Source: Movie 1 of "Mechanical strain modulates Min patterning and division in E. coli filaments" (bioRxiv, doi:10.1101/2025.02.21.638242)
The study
The authors block division in E. coli with the antibiotic aztreonam, which inhibits the septal cell-wall protein FtsI, so that cells keep elongating as filaments. They ask whether mechanical effects in such filaments are related to the Min protein pattern and to later division, using time-lapse microscopy, simulations, patterned substrates and microfluidics.

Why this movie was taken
It is part of the basic description of filament growth on an unpatterned surface. It shows one filament (strain DH5α carrying a YFP::MinD / MinE::CFP plasmid) on an agarose pad of M9 medium with 10 µg/ml aztreonam at 37 °C; by the general protocol, cells spend about 2 h on the pad before imaging. Single panel, phase contrast only: the cell is dark with a bright halo on a grey background, and no fluorescence is shown. Frames are 10 s apart; the printed clock (min:s) runs from 00:00 to 30:00. Scale bar 10 µm.

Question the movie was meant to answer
What happens to the length and shape of a single filament while it grows on the pad?

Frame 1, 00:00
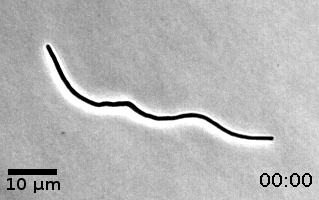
This is a single *E. coli* cell that keeps growing but cannot divide. Normally, MreB-guided synthesis inserts new peptidoglycan along the side wall, and turgor stretches that wall so the rod lengthens at nearly constant width. FtsZ assembles into a ring at midcell partway through the cycle; after a lag, late proteins arrive, constriction starts and FtsI helps build the septum (PMC9426451), so the cell divides at about twice its birth length. MinD and MinE oscillate along the membrane, carrying the inhibitor MinC and keeping FtsZ away from the poles. Aztreonam blocks FtsI but leaves side-wall synthesis running, so growth that should yield many daughters goes into one long tube. The movie tests what that elongation does to filament shape when the whole body must slide against agarose. Min dynamics are not visible in phase contrast.

The cell is already deeply filamentous: its contour is roughly 54 µm, against a typical few micrometres, with a fairly even width just under 1 µm. I see no completed septum or clear constriction, consistent with the block, though stalled division rings would be invisible here. The filament is already bent, with a broad arc toward one pole, a sharper bend nearer the middle and gentler waves toward the other pole. Probably drag and adhesion resisted elongation during the earlier growth on the pad and the filament buckled, but one frame cannot exclude curvature from placement or uneven wall growth.

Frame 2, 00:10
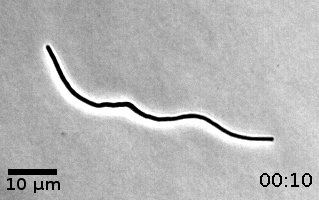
The filament is holding its shape: over these 10 s every bend persists, the width stays even and no constriction appears. The whole cell shifts sideways by only about 0.1-0.2 µm, nearly equally along its length, which fits stage or pad drift rather than growth or bending.

Wall synthesis has probably not paused. If a cell this long doubled its length in about 40-60 min, a plausible range for this medium at 37 °C, it would add only about 0.1-0.15 µm in 10 s, shared between two poles. The pole-to-pole distance, which drift cannot change, rises by about 0.05 µm, in the right direction but barely above measurement noise. The steadiness does show that the bends are not fast thermal wriggling or swimming. The filament is probably held by contact with the agarose, so its shape should change on the slower timescale of growth, unless stored bending is suddenly released. Whether the curves are elastic or built into the wall remains open.

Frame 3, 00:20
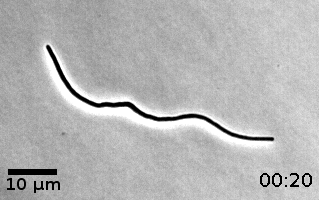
The filament keeps its bends while its ends begin to separate, the first sign of elongation. The sharper bend near the middle and the gentler waves stay in place, and no constriction appears. The pole-to-pole distance grows by about 0.1 µm in this step and 0.15 µm since the start, small but more than the noise of about 0.03 µm.

This is what steady growth would give. In *E. coli*, new peptidoglycan goes in at many sites along the side wall while the polar caps stay largely inert, so each segment should lengthen only slightly and push its neighbours outward. At the growth rate assumed earlier, about 0.2-0.3 µm would have been added over the first 20 s, so most of it may already be reaching the poles, with a little possibly absorbed by slight bending. The lack of any sudden straightening or snap means that contact with the agarose and the wall's own stiffness are, for now, probably enough to hold this shape.

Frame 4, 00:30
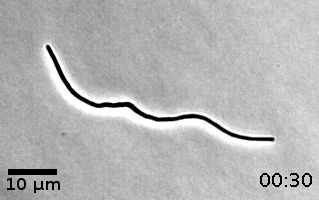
The filament keeps its shape for another 10 s while slowly elongating, with the broad arc, the sharper bend near the middle and the gentler waves all in place, and no constriction along its even width. Its poles have now moved apart in each of the three steps so far, by about 0.23 µm in 30 s. That is close to 0.5 µm/min and several times the measurement noise, so growth is now detectable.

The middle bend neither tightens nor opens measurably. If agarose drag held the poles back completely, newly inserted wall would have to deepen existing bends; if the ends slid freely, it would all push the poles outward. The ends clearly do slide. At the growth rate assumed earlier, roughly 0.3-0.5 µm of wall would have been added, so some could still be going into bending too slight to see. The filament is not buckling or releasing stored bending abruptly, so any remodelling is slow.

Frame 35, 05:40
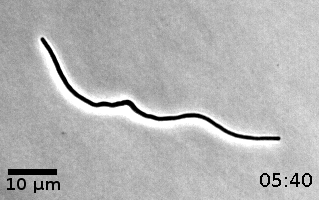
Five minutes of growth now show where the new length goes: both into sliding poles and into deeper bends. Allowing for slight drift, the pole beyond the broad arc has advanced about 1.7 µm and the other about 1.3 µm. Contour length rises from roughly 54 to 58 µm, about 6%, implying a doubling time near an hour. Width stays even and no constriction appears, as expected if side-wall synthesis continues while FtsI is blocked. The broad arc and the gentle waves stay within about 0.1 µm of their places on the pad, so each end appears to slide along a path its own body has already laid. Shape alone cannot locate the new wall, but *E. coli* poles are known to be largely inert, so insertion along the body is the likely source.

The middle bend has sharpened, the ripples beside it have deepened, and the arc-side end now turns slightly outward; the waves in the other half barely deepen. Sliding drag should build compression toward mid-filament, so growth-driven buckling there is likely. Locally uneven wall growth remains possible, and nothing shows whether these bends are elastic.

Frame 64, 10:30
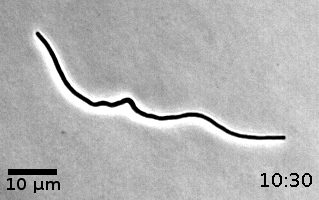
The filament keeps elongating at about the same pace, and its middle is still taking up growth that the sliding ends do not relieve. Contour length rises from roughly 58 to 61 µm, about 5% in 4:50, so the doubling time remains near an hour. The arc-side pole advances about 1.4 µm and the other about 1.1 µm; the remaining half micrometre or so goes into deeper bends.

The sharp middle bend stands higher with a steeper flank and its small ripples deepen slightly, while the gentler waves hardly change. An existing bend gives compression a longer lever arm, so buckling probably reinforces itself there; a locally softer wall or uneven growth could also contribute. In other work, MreB was enriched where the *E. coli* surface curves inward, which in simulations is enough to straighten a bent cell (PMC5876373), although single-molecule tracking found only a weak link between MreB and curvature (PMC7089770). Any such correction is not keeping up here. The arc-side tip turns farther outward. I see no constriction, so division still appears blocked.

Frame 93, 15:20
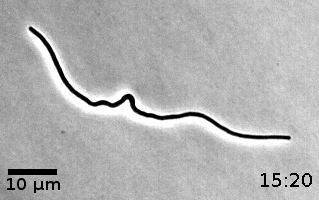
The filament keeps elongating, and growth-driven buckling is now concentrating in its middle bend. Contour length rises from about 61 to 65 µm, roughly 6%, so the doubling time is still near an hour. The arc-side pole slides out about 1.7 µm and the other about 1.1 µm, leaving just over 1 µm taken up by bending.

Most of that goes into the sharp middle bend: its crest rises from about 0.9 to 1.7 µm above the neighbouring trough, its steep flank becomes almost perpendicular to the filament, and its two feet draw slightly closer. That inward movement supports compression from both sides, probably because drag keeps growth near the centre from being relieved at the poles. Faster local wall growth could still add to it. The gentler waves stay almost fixed, so buckling remains localized. The arc-side tip turns farther outward, perhaps through asymmetric drag or uneven wall growth. No constriction appears.

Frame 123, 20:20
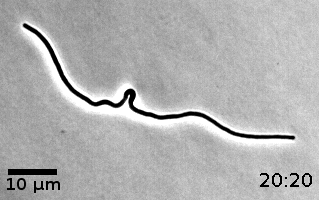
The filament's middle bend is folding into a hairpin, so buckling now takes up a larger share of growth. Contour length rises from about 65 to 70 µm in five minutes, close to the earlier rate. The arc-side pole slides out about 1.4 µm and the other about 0.9 µm, leaving roughly 2.5 µm for bending. The crest climbs from about 1.7 to 2.7 µm above the neighbouring trough, the steep flank leans past perpendicular, and the feet draw together, as expected if both arms are pushing inward.

The bend's centreline radius is now clearly below 1 µm, comparable to cell width. Elastic strain alone would be severe, so the wall has probably also remodelled, with more net growth on the outer side than the inner; in other work, growing *E. coli* filaments bent by flow kept growing curved after the force was lowered, whereas non-growing ones sprang back (PMC3879274). Only releasing the load would test this. The gentler waves remain nearly fixed, the arc-side tip turns farther outward, and no constriction appears.

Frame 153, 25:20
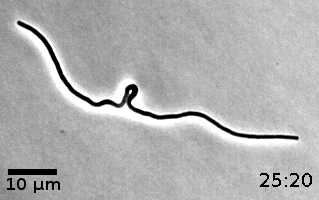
The filament's two arms are now feeding into the hairpin from both sides, closing its neck and leaving a teardrop-like loop. Contour length rises from about 70 to 75 µm. Corrected for drift, the arc-side pole slides out about 1.2 µm and the other about 0.8 µm, so the fold absorbs most of the rest. Its crest rises by nearly 1 µm, while the adjacent ripples and opposite foot move inward, supporting compression toward mid-filament. The gentler waves barely change.

Over the last few minutes the arc-side arm of the loop has become greyer and thinner, both where the arms nearly meet and down to its foot. This segment may be tilting or lifting out of focus, a route crowded buckles can take, but halo overlap could also lighten it. Local wall or cytoplasmic change is not excluded. The paleness persists without collapse or loss of darkness elsewhere, so there is no sign of lysis, and it is not evidence of a septum.

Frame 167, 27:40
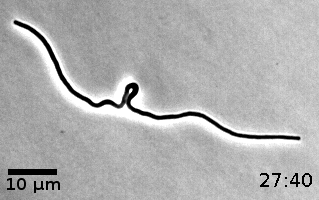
The filament is still elongating, and the hairpin is now growing taller more slowly, with about half of the new length escaping at the ends. The arc-side pole advances about 0.7 µm and the other about 0.4 µm, slightly faster together than over the previous five minutes. Contour length rises by roughly 2 µm, to about 77 µm, as expected at a doubling time near an hour. The crest rises only about 0.3 µm, so the lengthening arms could account for most of the remainder. Probably the crowded arms and tight curvature now resist further closure, although this short interval cannot establish a lasting shift.

The loop is not shrinking: its opening lengthens and widens slightly while the arms stay almost touching at the neck, so new wall is enlarging the head of the fold. The greyer arm remains continuous, pale at both its neck and its foot, which fits overlapping halos or a slight tilt out of focus; contact or crossing cannot be confirmed. The neighbouring ripples and gentler waves barely change, and there is no sign of septation or lysis.

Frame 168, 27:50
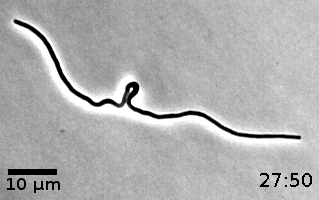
The filament holds its folded shape over these 10 s while its ends creep apart. Both poles, the hairpin crest and the ripples shift together by about 0.1-0.2 µm, and debris on the pad moves with them, so most of the visible movement is drift. At a doubling time near an hour, a cell of about 77 µm should add about 0.15 µm of wall in this interval. The pole-to-pole distance, which drift cannot change, rises by about 0.13 µm, mostly at the gently waved end, so the cell is probably still elongating.

The tight loop neither springs open nor snaps shut. It is probably held by the inward push of the two arms, contact with the agarose and some remodelled wall curvature, though this frame cannot separate them. The arc-side arm stays pale but continuous beside the neck. Its persistence argues against a momentary focus flicker, while a stable tilt or overlapping halos remain possible. No constriction or lysis appears.

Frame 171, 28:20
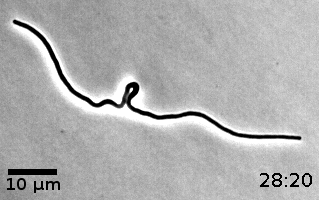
The filament changes little in 30 s, but the small movement present fits continued elongation. After allowing for a slight shift shared with debris on the pad, the arc-side pole lies about 0.2 µm farther out; the other pole's advance is about 0.05 µm, close to noise. At a doubling time near an hour, side-wall synthesis should add nearly 0.5 µm to a cell this long, so the poles need not account for all of it. The rest could be spread through slight bending too small to measure.

The hairpin's crest rises by less than 0.1 µm and its neck neither opens nor snaps shut. This is compatible with the suggestion that the crowded fold now resists further closure, but 30 s is too short to test it. The arc-side arm stays pale and continuous beside the neck, which favours a stable tilt or halo overlap over progressive damage. No constriction or lysis appears.

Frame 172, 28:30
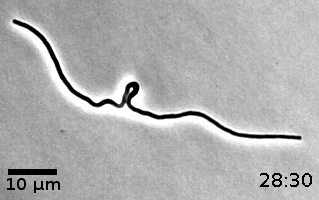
The filament holds its shape over these 10 s. The gently waved half and its pole shift by about 0.1 µm, with little change in form, and the hairpin moves no more than that, so this is drift or jitter rather than measurable growth. At a doubling time near an hour, side-wall synthesis should add only about 0.15 µm across the whole cell, so the stillness does not mean growth has stopped.

The last 12-13 µm or so before the gently waved pole stays almost straight while the hairpin remains tightly folded. That contrast fits drag-built compression, which should be lowest near a free end and higher toward mid-filament, although a local difference in wall stiffness or growth could also contribute. The hairpin's neck neither opens nor closes, and its greyer arm stays continuous. No constriction or lysis appears.

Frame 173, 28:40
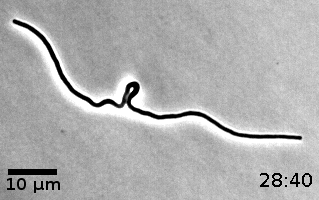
The filament shows no resolvable change in shape over these 10 s, but it does get slightly longer. The gently waved half and its pole lie about 0.1 µm farther along the cell's axis; the hairpin and a speck on the pad shift the same way by about half as much or less, so part of this is drift. The arc-side pole moves out by less than 0.1 µm. Together the poles separate by about 0.17 µm, more than measurement noise and close to the roughly 0.15 µm that side-wall synthesis should add to the whole cell.

The gently waved half moves without changing its bends, and its straight end segment stays straight, so compression there is still probably too weak to start a new buckle. The hairpin's neck and its paler, continuous arm also persist, with no snap, constriction or lysis. The fold therefore remains stable on this timescale, although whether elastic load or remodelled wall holds it is still unresolved.

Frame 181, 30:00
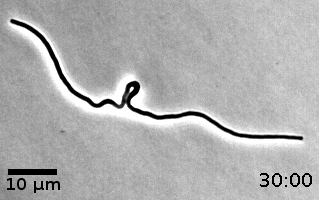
The filament keeps elongating to the end of the movie: over these 80 s the arc-side pole slides out about 0.45 µm and the other nearly 0.3 µm, while specks on the pad stay put, so this is growth rather than drift. Side-wall synthesis at the earlier rate should have added about 1.3 µm. The remainder is probably absorbed in the mid-filament folds, where the hairpin's crest rises by about 0.15 µm and its neck stays closed, although a slightly slower growth rate is also possible.

The poles' combined speed, about 0.5 µm/min, lies within its range since the start, so the ends do not slide faster although the cell has become much longer.

Over 30 min the contour has grown from roughly 54 to about 79 µm with no visible constriction. Its ends slid while its middle buckled into a hairpin, as expected if drag traps compression there. Whether that curvature is elastic or remodelled wall, and how Min responds, this movie cannot show.

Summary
*E. coli* lengthens by inserting peptidoglycan along its side wall under turgor. Aztreonam blocks FtsI, so this cell keeps elongating without building a septum. From 00:00 to 30:00 it showed no visible constriction and kept a nearly even width apart from the crowded fold.

The contour grows from about 54 to 79 µm, with a few per cent of uncertainty at the end because the arms of the fold nearly touch. The doubling time is about 60 min over the first 15 min and about 55 min overall.

The poles slid outward by about 9 µm at the arc side and 6 µm at the other. Their combined speed stayed near 0.5 µm/min and did not rise as the cell lengthened, so the middle took up the remaining growth. A pre-existing bend sharpened by 05:40, was a hairpin by 20:20 and a narrow-necked loop by 25:20. The kymograph shows the crest rising smoothly, without a snap. This fits compression from distributed drag and adhesion, although force was not measured.

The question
The filament lengthens by about 45% in 30 min while its shape becomes more bent, mainly at one site. End-to-end distance grows only from about 50 to 64 µm, so about 10 µm of the added contour goes into bending. The frames at 00:00, 05:40, 20:20 and 30:00 show this best; the poles move apart by only about 0.08 µm per 10 s, steady in direction but hard to see.

The movie answers the question clearly for this filament: it elongates, its ends slide and its middle folds. It answers only partly why. Drag-driven buckling fits best, and the paper's growing-chain simulation (Movie 2) also buckles near its middle while its ends slide, but local differences in growth or wall stiffness remain possible. One cell cannot show how typical this is; later division is not visible, and Min only in the companion fluorescence movie.

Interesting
1. The broad arc and the gentle waves stay nearly fixed on the pad while the straight segment at the waved end lengthens from roughly 6 to 13 µm. The cell may slide along its own track, so wall would bend and straighten as it passes; growth may instead be uneven. The pattern is fairly certain, its cause is not. In the companion MinD movie of this filament (Movie 3), the stationary Min nodes in the waved half shift through these fixed waves after about 15 min, which favours sliding, but nodes need not be fixed to the wall. Spots of labelled wall would follow material points.

2. Contour between the troughs flanking the fold rises from about 13 to 23 µm, roughly 75%, against about 45% for the whole cell, 50% for the arc-side arm and 25% for the other. Neighbouring wall probably feeds inward: from about 15 to 30 min, MinD nodes on both sides move roughly 3-4 µm toward the fold. Faster local synthesis is still possible. I am fairly confident of the excess. Fluorescent D-amino acid pulses would map synthesis, and releasing the filament into liquid would show how much curvature is elastic.

3. The loop's arc-side arm looks paler from about 22:00 to 30:00. It may be tilting out of the plane, an escape from crowding, but halo overlap could mimic this; confidence is low. MinD still outlines a continuous membrane with distinct edges there in Movie 3, which argues against a break or lysis. Membrane-stained z-stacks would test it.

